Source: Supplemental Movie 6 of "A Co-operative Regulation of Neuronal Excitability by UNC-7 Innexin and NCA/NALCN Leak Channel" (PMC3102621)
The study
The authors use mutants, transgenes, electrophysiology and behaviour to ask how UNC-7, a gap junction protein, contributes to neuronal activity and movement, and whether it interacts with the NCA channel. Animals lacking UNC-7 were already known to be uncoordinated, with irregular body bends and kinks; wild type moves in smooth sinusoidal waves.

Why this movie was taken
It is one of a set comparing locomotion of different genotypes. The caption gives an unc-7(e5) animal (null allele) carrying a transgene that expresses UNC-7 from a pan-neuronal promoter. Companion movies show the mutant without the transgene and with altered UNC-7 forms. Single view of worms on a culture plate in transmitted light; no fluorescent marker is viewed. More than one worm can be in view; the caption does not say whether each carries the transgene. Strains were cultured at 22°C. Frame interval, playback speed and scale are not stated.

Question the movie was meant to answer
How does an unc-7 mutant move when UNC-7 is supplied in neurons?

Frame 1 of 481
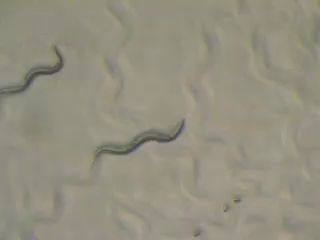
A crawling nematode turns neural activity into travelling body bends: cholinergic motor neurons contract body-wall muscle on one side while GABAergic neurons relax the opposite side. From other work, B-type motor neurons drive forward movement and A-type backward, under premotor interneurons such as AVB and AVA. Innexin gap junctions couple these interneurons to the motor neurons, with UNC-7 acting largely on the interneuron side, and NCA leak current helps set neuronal excitability. Without UNC-7, bends lose their coordination and the body kinks. Here UNC-7 has been returned to neurons only, so smooth movement would argue that its neuronal loss causes the defect; it would not by itself separate gap-junction coupling from another UNC-7 role, such as one involving NCA.

At this moment the central worm holds gently rounded bends that alternate along its body, with no sharp kink, and its neighbour, partly out of view, holds a similar posture with a tighter bend near one end. The central worm's finely tapering end is probably its tail, placing the head at the opposite, blunter end. Such postures suit an organised dorsal–ventral pattern, but a single frame cannot show whether bends are travelling, or in which direction. Whether the neighbour carries the transgene is unknown.

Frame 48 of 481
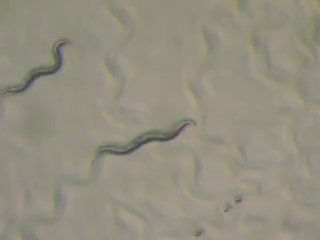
The central worm is crawling slowly forward, its blunter end leading and starting a new bend opposite to the one just behind it. This supports the earlier head assignment. The head first extends along its existing line, then turns over, while the bends behind stay almost fixed on the agar as the tail creeps after them. Since the body slides through nearly stationary bends, each bend is shifting tailward relative to the body, which is how a worm gains thrust. The advance is only about a tenth of a body length, and real speed is unknown.

Head motor circuits are probably switching muscle activity to the opposite side, with B-type motor neurons passing each bend backward, partly through stretch-sensitive coupling known from other work. The neighbour does the same, its tip making a reversed bend ahead of a retained one. Neither animal kinks, as expected if neuronal UNC-7 restores coordination, but less than a full wave has passed.

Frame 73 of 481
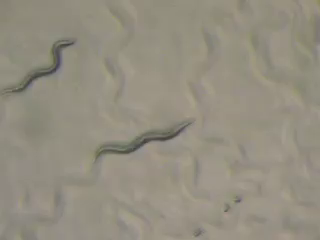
The two worms now part ways: the neighbour keeps crawling forward, while the central worm stalls and takes back its new head bend. In the central worm, the hooked tip uncurls over the first half of the interval until it lies in line with the anterior body, and the posterior bends barely move. This corrects my reading of the hook as a bend about to pass tailward: it was never handed on and behaves more like a head swing. By the end the tip has drawn back slightly and the rear reaches a little further along its old track. That could be a reversal starting, with AVA and A-type neurons taking over from AVB and B-type, but the shift is small enough that a pause fits too.

The neighbour extends its head beyond its retained anterior bend and pulls its tapering tail into view, so its bends still travel tailward. Pauses and reversals are normal in wild type, and neither body kinks, so the stall alone is no sign of failed rescue.

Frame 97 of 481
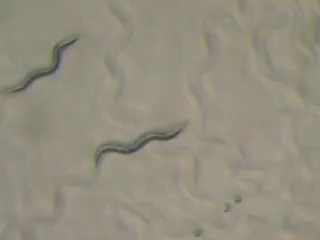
The central worm has now gone into reverse, which settles the pause-or-reversal question from the last note. After barely moving at first, it slides tail-first: its tail pushes down the old track while its head withdraws, leaving a faint groove ahead. The mid-body bends stay almost fixed on the agar, so they shift headward relative to the body, the opposite of forward crawling. Probably AVA and A-type motor neurons now dominate over AVB and B-type, though no neuron's activity is visible here.

The neighbour still creeps forward; its front bend opens as the head swings outward and the tail follows, so the reversal is not shared. In other work, UNC-7-dependent coupling of AVA to A-type neurons holds A-type activity down at rest and so limits spontaneous reversals (PMC5780044); one reversal cannot show whether that brake is back. The reversal is smooth, but unc-7 mutants also begin reversals with smooth waves before they kink (PMC2694797), so backing up by less than a tenth of a body length says little about rescue.

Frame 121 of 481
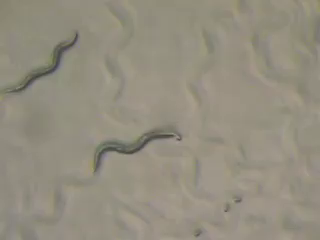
The central worm keeps backing up slowly while its head swings to the other side. Its tail creeps a little further down the old track as its mid-body bends hold almost still on the agar. The head barely changes at first, then swings across and straightens the anterior body, and finally its tip curls into a tight hook late in the interval. The hook stays at the tip, so it is probably a head movement: from other work, head and neck muscles receive their own motor input and can bend apart from the body wave. Contraction on one side of the head could steer the worm as it leaves the reversal, but no turn has followed yet. The hook is sharper than earlier bends, yet the body remains smooth, so it does not count as the body kinking expected without UNC-7.

The neighbour curls its head the opposite way while its forward progress stalls. Its tail ends slightly further back, too small a shift to call a reversal.

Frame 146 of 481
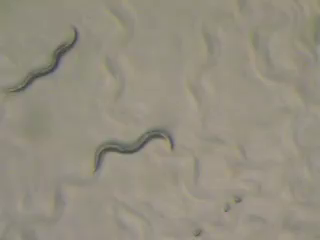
The central worm has stopped backing up and is building a new anterior bend. Its tail and mid-body bends hold their places on the agar while the tight hook at the tip broadens steadily tailward, until head and neck form one smooth arc. This corrects my last note: the hook did not stay confined to the tip. Probably muscle on the inner side of the curve is recruited progressively behind the nose, first by head motor circuits and then by neck motor neurons, as backward drive fades. A head-to-tail spread fits preparation for forward crawling, but the tail has not followed, so a steering bend without forward movement remains possible.

The neighbour resumes its slow forward creep late in the interval: its head first straightens, then arcs again to the same side, and its tail draws further into view. Both bodies stay smoothly curved, and in the central worm the sharp hook resolves into a graded bend rather than a persistent kink, which is consistent with rescue.

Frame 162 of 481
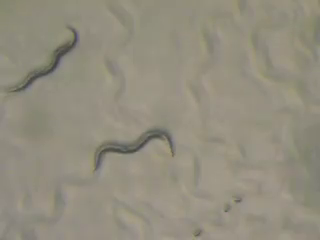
The central worm is probably starting forward again: its head lengthens out of the anterior arc while its tail appears to creep up only slightly behind. Little moves at first; then, from about mid-interval, the nose pushes onward in the direction the neck already points, and the mid-body bends hold their places on the agar. This favours the forward-crawling reading of the last note over a steering bend held in place. Extension could also come from the head simply uncurling, and the tail shift is near the limit of what can be resolved, so a change from AVA/A-type to AVB/B-type drive remains an inference.

The neighbour deepens its head bend to the same side as before, while its body and tail stay essentially still, so its forward creep has paused. Head motor circuits can probably act here without engaging the body wave. Neither worm kinks, but too little wave travel occurs to test how well neuronal UNC-7 restores propagation.

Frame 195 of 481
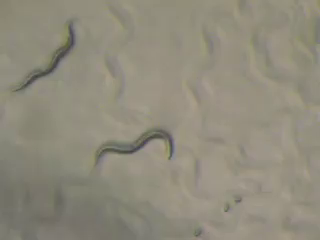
The central worm is now crawling forward, which supports the tentative reading in my last note: its tail follows along the old track as its head advances. The head moves first, with its tip turning inward and deepening the anterior bend to the same side; the tail stays put at first, then draws up slowly from about mid-interval. A shadow blurs the tail tip at the end, but the advance had begun before it arrived. The bends behind hold their places on the agar, so they again shift tailward relative to the body. AVB and B-type motor neurons have probably regained control after the reversal.

The neighbour also resumes forward movement: its curled head opens and extends, and its tail then follows. Both worms thus move head first and body after, without kinking. The central worm has gone from forward to backward and back to forward smoothly, consistent with rescue, though each run is short.

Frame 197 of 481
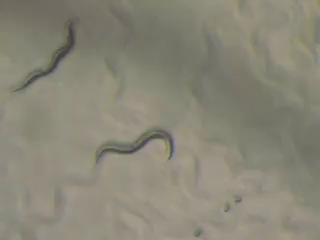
Neither worm changes its posture or position measurably over these two frames, so the interval is too short to show whether the central worm's forward run is continuing. Its anterior bend stays hooked and its mid-body bends hold their places; the passing shadow changes the contrast along the body, not the muscle activity. With that shadow now off the tail, its tip still lies drawn up along the old track, so the advance I described last time was not an effect of the shading.

The neighbour also keeps its shallow alternating bends with its head extended. A held shape over so brief a time does not distinguish a pause from slow crawling, and it adds nothing for or against rescue by neuronal UNC-7 beyond the continued absence of kinks.

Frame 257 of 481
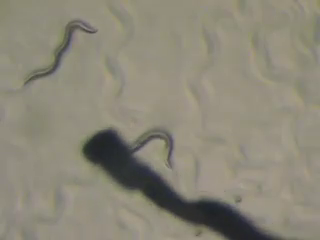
The neighbour now gives the clearer forward run. Its head swings to one side, and the body pushes through that bend until it sits behind the head, while the tapering tail draws up and leaves a faint groove. This bend is passed tailward rather than withdrawn, consistent with B-type motor neurons carrying a head-initiated bend into the body wave.

The central worm advances over the first half, its nose extending out of the anterior arc as its tail slides along the old track. It then halts, and by the end only the head tip is swinging outward.

A dark, elongated object, probably the experimenter's pick, comes into focus and covers the rear half; the earlier passing shadows were probably this tool out of focus. Touch to the tail normally drives forward movement through PLM neurons and AVB. No clear acceleration follows, but contact cannot be confirmed, so this is not evidence of a failed response. The visible bodies remain free of kinks.

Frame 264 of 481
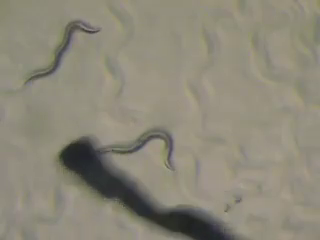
The central worm has not yet launched a run, although the pick has moved back toward its tail and now sits beside or over it. Its anterior arc and newly uncovered mid-body bend hold their places, and only the head tip keeps edging outward, continuing the swing already under way. The uncovered body curves smoothly in alternating bends, so the rear half hidden last time was not kinked. Its tail end has changed, though: it no longer hooks down into its old groove but points straight back at the pick, so the tool has probably pushed it.

The experimenter is thus probably trying to provoke forward movement, although the tool hides the contact itself. If the tail is touched, PLM neurons should excite the forward circuit through AVB, but these few frames are too brief to judge a response or the rescue of evoked movement.

The neighbour, away from the pick, pushes its head slightly further along its path while its body hardly shifts, probably the slow continuation of its own forward run.

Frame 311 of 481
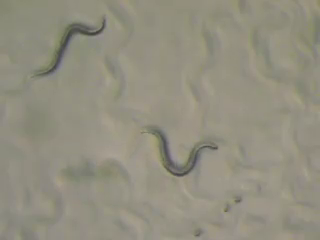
The central worm launches its longest and fastest forward run so far, probably provoked by the pick. While the pick sits sharply focused at its tail, its head turns onto a new course and the body follows; it advances about half a body length along its track, and keeps going after the pick lifts away. The tool leaves a mark on the agar and the tail ends up off its old line, so contact is likely, though not directly seen. Touch would excite PLM neurons, favouring AVB and B-type drive; a spontaneous run remains possible. In other work, touch neurons themselves need UNC-7 to sense gentle touch (PMC7010410), so pan-neuronal UNC-7 might restore sensing of the prod as well as the crawling.

The head makes alternating turns, and the bend it first lays down becomes a mid-body bend while the older crest reaches the tail. The run is therefore compatible with neuronal UNC-7 being enough for sustained, kink-free tailward propagation, a stronger test than the earlier short runs but still shorter than the one body length that unc-7 mutants can cover before kinking (PMC2694797).

The neighbour, not approached, swings its head to the opposite side and creeps forward far less.

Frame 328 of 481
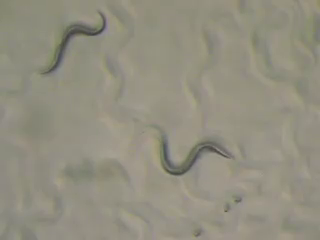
The central worm keeps crawling forward with the pick out of view, so the run outlasts whatever stimulus began it. Its head advances steadily by roughly a seventh of a body length and extends out of the newest anterior bend, which becomes longer and more rounded as the neck feeds into it. That crest and the deep mid-body bend stay nearly in place on the agar while the tail draws up its track, so both bends are passing tailward along the body. Probably AVB and B-type drive persists, with each body region repeating the curvature of the one ahead of it.

The neighbour also advances early in the interval, its tail drawing up behind it. It then slows while its head curls further to the same side. Because this unprodded animal moves forward too, the central worm's present progress need not depend on touch. Both bodies stay kink-free, extending the evidence for coordinated forward propagation with UNC-7 supplied in neurons.

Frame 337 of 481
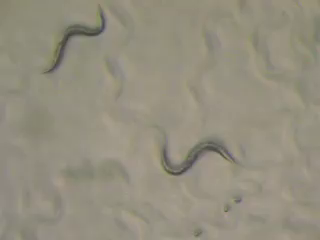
The central worm's forward run continues at much the same pace, covering rather less than a tenth of a body length in this short interval. Its head moves onward along the direction it was already pointing, lengthening the newest anterior bend, and its tail draws up along the old track. The anterior crest and deep mid-body bend hold their places on the agar, so the body is still sliding through them and the wave still passes tailward. AVB and B-type drive has therefore probably not faltered, and there is no sign of the head withdrawal that began the earlier reversal.

The neighbour opens the head curl it had deepened before: its nose extends outward and its tail follows slightly, so it too is probably creeping forward. Its head shift appears mostly at the end, when the compressed image refreshes, so its timing is uncertain. Neither body kinks, but so short a stretch adds little to the evidence for rescue from the longer run.

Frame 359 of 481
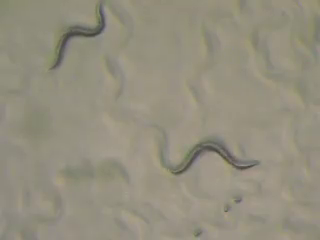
The central worm's forward run goes on at an even pace, and it adds a new half-wave. Its head barely moves at first, then turns to the side opposite the bend behind it, and the neck feeds into that turn as a shallow, rounded bend. Over the interval it advances by roughly a fifth of a body length, while the tail slides down its old track and leaves an empty groove. Because the body slides through bends that stay almost fixed on the agar, the former anterior crest now lies at mid-body and the former mid-body bend has reached the tail. Head motor circuits probably set the alternation, with AVB-driven B-type neurons relaying each bend tailward.

Each bend moves on smoothly to the rear, as expected if neuronal UNC-7 restores propagation, though real speed remains unknown and coupling is not measured.

The neighbour creeps forward more slowly, its nose reaching the edge of view as its tail draws up. Neither body kinks.

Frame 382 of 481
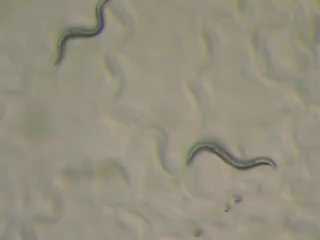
The central worm sustains its forward run, and a bend that began at its head has now travelled the full length of its body. The deep bend that had reached its tail has run off the end, as the tail slides out of it and leaves its groove behind. The next crest, nearly fixed on the agar, now lies in the rear half, and the bend ahead of it is entering mid-body. The advance is steady, about a sixth of a body length. The head extends first, and only late does its tip turn to the opposite side. Head motor circuits are probably starting the next half-wave while AVB and B-type drive carries the older ones back, but an earlier tip bend was withdrawn, so this one may not be passed on.

Following one bend from head to tail without a kink is stronger support for restored propagation by neuronal UNC-7 than posture alone. The neighbour also creeps forward, its head leaving view as its tail draws up.

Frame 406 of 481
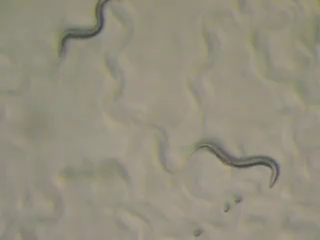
The central worm carries its newest head bend into the body wave, settling the doubt in my last note: this bend is not withdrawn. The tip curls first, deepening the bend over roughly the first half; then the head pushes on through it, so the bend comes to lie in the neck with a length of head beyond it. The tail draws up its track throughout, by about an eighth of a body length, so this is forward crawling and not just a head swing. The older rear crest has reached the tail, and the opposite bend now occupies mid-body.

Probably head motor circuits set the turn and B-type neurons pass it on, perhaps as stretch from the bent neck recruits the segment behind. The new bend is tighter than those behind it but evenly rounded, unlike a kink. Another alternating half-wave thus joins the train, as expected if neuronal UNC-7 restores coordination.

The neighbour also advances slowly, its tail sliding up its track while its head is out of view.

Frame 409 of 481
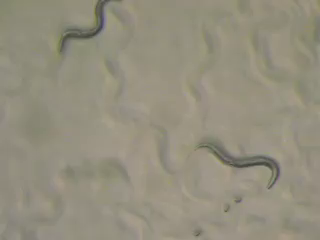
The central worm continues its forward run, deepening the newest bend at the head end over this very short interval. Its nose edges onward and curls a little further toward the inner side of the neck bend, while the mid-body and rear bends hold their places on the agar and the tail tip appears to draw up slightly. Head and neck muscle on the inner side of the curve is probably still contracting, so this half-wave has not yet switched to the opposite side. The bend remains evenly rounded rather than kinked.

The neighbour's tail also lies slightly further along its track, consistent with continued slow crawling. Most of these shifts appear at the last frame, when the compressed image refreshes, so they probably built up over earlier frames and say little about speed. The interval fits the ongoing coordinated run but adds no new test of rescue by neuronal UNC-7.

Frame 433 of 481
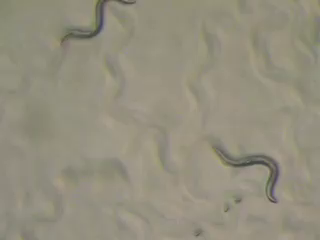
The central worm switches its head to the opposite side and begins another half-wave, the switch that had not yet come in my last note. Its head first advances and uncurls from the neck bend, straightening by about mid-interval; only then does the tip turn the other way, tightening into a small hook. Meanwhile the tail draws up steadily by roughly an eighth of a body length, sliding out of the rear crest and leaving a groove. The neck bend stays nearly fixed on the agar with more body now ahead of it, so it is passing tailward.

Head motor circuits probably relax one side and contract the other while AVB and B-type drive continues behind. Whether the new hook will be handed on is not yet clear. Regular alternation without a kink further supports rescue by neuronal UNC-7.

The neighbour also creeps forward, its tail drawing up as its front end comes back into view.

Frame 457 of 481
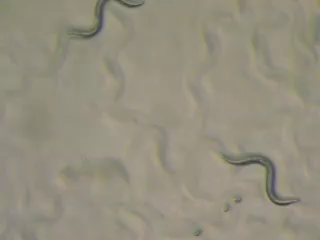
The central worm passes its new head hook into the neck, settling the question left open in my last note: this bend joins the body wave instead of being withdrawn. The tip curls further over the first third or so. The head then pushes on through the curve, leaving a broad, rounded bend behind a straightening tip. The tail draws up throughout, by a little over a tenth of a body length, leaving an empty groove; the run is slower now than when it began. The older opposite bend holds its place on the agar and now lies at mid-body.

Neck muscle probably takes over the contraction begun at the head, with B-type neurons relaying it under AVB drive, while the straightening tip may precede another switch of side. Successive opposite bends have now been handed on during one run without a kink, which supports coordinated forward propagation with neuronal UNC-7, though not its molecular mechanism.

The neighbour also creeps forward, its tail sliding up its track as more of its front end comes into view.

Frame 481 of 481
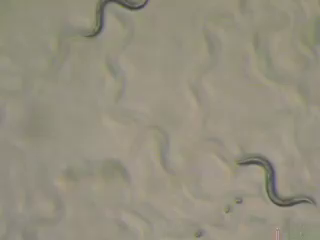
The central worm ends the movie still running forward, and its head is switching sides once more. For about the first half the nose pushes on along the line of the neck bend, still angled toward its inner side; then the tip levels out and, late, turns to the opposite side, as the straightening tip in my last note suggested it might. The tail draws up throughout, by about a seventh of a body length, leaving an empty groove. The neck bend and the opposite crest hold their places on the agar, so both have passed further tailward. Head motor circuits are probably starting the next half-wave while B-type neurons carry the older ones back; whether this tip bend is handed on lies beyond the movie.

The neighbour also creeps forward, its tail sliding out of its rear bend.

Since the pick reached its tail, the central worm has covered about one and a half body lengths without kinking. In other work, unc-7 mutants typically kink within one body length of forward movement, and rescue was scored as several (PMC2694797). The run therefore supports a neuronal requirement for UNC-7 without fully meeting that standard, and it cannot separate gap-junction coupling from an NCA-related role.

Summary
Crawling worms turn head bends into a body wave. Head circuits choose the side, and motor neurons relay alternating muscle contraction along the body; in other work, AVB and B-type neurons drive forward movement, AVA and A-type backward. No neuron's activity was viewed here.

The central worm edged forward (frames 1–48), stalled and withdrew its head bend (48–73), then backed up smoothly by about a tenth of a body length (73–121). It formed a tight head hook that broadened into a neck arc (121–146) and moved forward briefly (162–195), with another short advance before frame 257. A pick, probably the experimenter's, came to its tail and probably pushed it (257–264). The worm then launched its longest and fastest run (264–311), which lasted without a break to frame 481 and slowed gradually to about half its first pace. New bends formed at the head, stayed nearly fixed on the agar and passed tailward as the body slid through them. The neighbour, not approached by the pick, crept forward with pauses, faster after about frame 300. Real times are unknown because the frame interval is not stated.

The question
Partly answered. The worm given UNC-7 in neurons moves in smooth, alternating bends without kinking. The best evidence is the run from frame 264 to 481: it covers about one and a half body lengths, and bends are followed from the head off the tail. In other work, unc-7 mutants typically kink within one body length of forward movement, and several were required to call rescue (PMC2694797). The smooth reversal (73–121) is weaker evidence, because mutants also begin reversals smoothly. In the companion movies, wild type shows similar travelling bends, three to four along the body and no sharper than these, whereas prodded unc-7(e5) animals loop or coil and make no sustained run. This supports rescue by neuronal UNC-7. Its degree stays open: there is one principal worm, a neighbour of uncertain genotype, no speed scale and a probably provoked run. The movie cannot separate gap-junction coupling from an NCA-related role.

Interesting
1. The worm withdrew one head bend (48–73), just before reversing, but passed others tailward (382–406, 433–457). Head bending may need sufficient forward drive to enter the body wave. The observation is firm, the cause a guess. Test: image AVB and B-type calcium while tracking curvature, and silence AVB during head bends.

2. The run was fastest while the pick was at the tail and then slowed, as a fading touch response would. UNC-7 is also needed in touch neurons for gentle touch (PMC7010410), so the transgene might restore sensing as well as crawling. Confidence is low: contact was not seen directly, and the unprodded neighbour roughly doubled its pace too, so vibration or chance may contribute. Test: activate touch neurons optogenetically and compare runs with mock trials in wild type, unc-7 mutants, and mutants with UNC-7 restored only in touch neurons or only in the motor circuit.

3. The central worm carried four to five bends until about frame 109 but three or four afterwards, so the change preceded the pick. Its bends were deepest early in the provoked run (294–318), then shallow again by 370–382. The neighbour also went from five or six bends to three by frame 306, without deepening. Changed motor drive or proprioceptive gain could do this, as could agar conditions. I am moderately sure of the change, unsure of its cause. Test: measure curvature and wavelength in many worms over time, on uniform agar, across genotypes and UNC-7 expression levels.

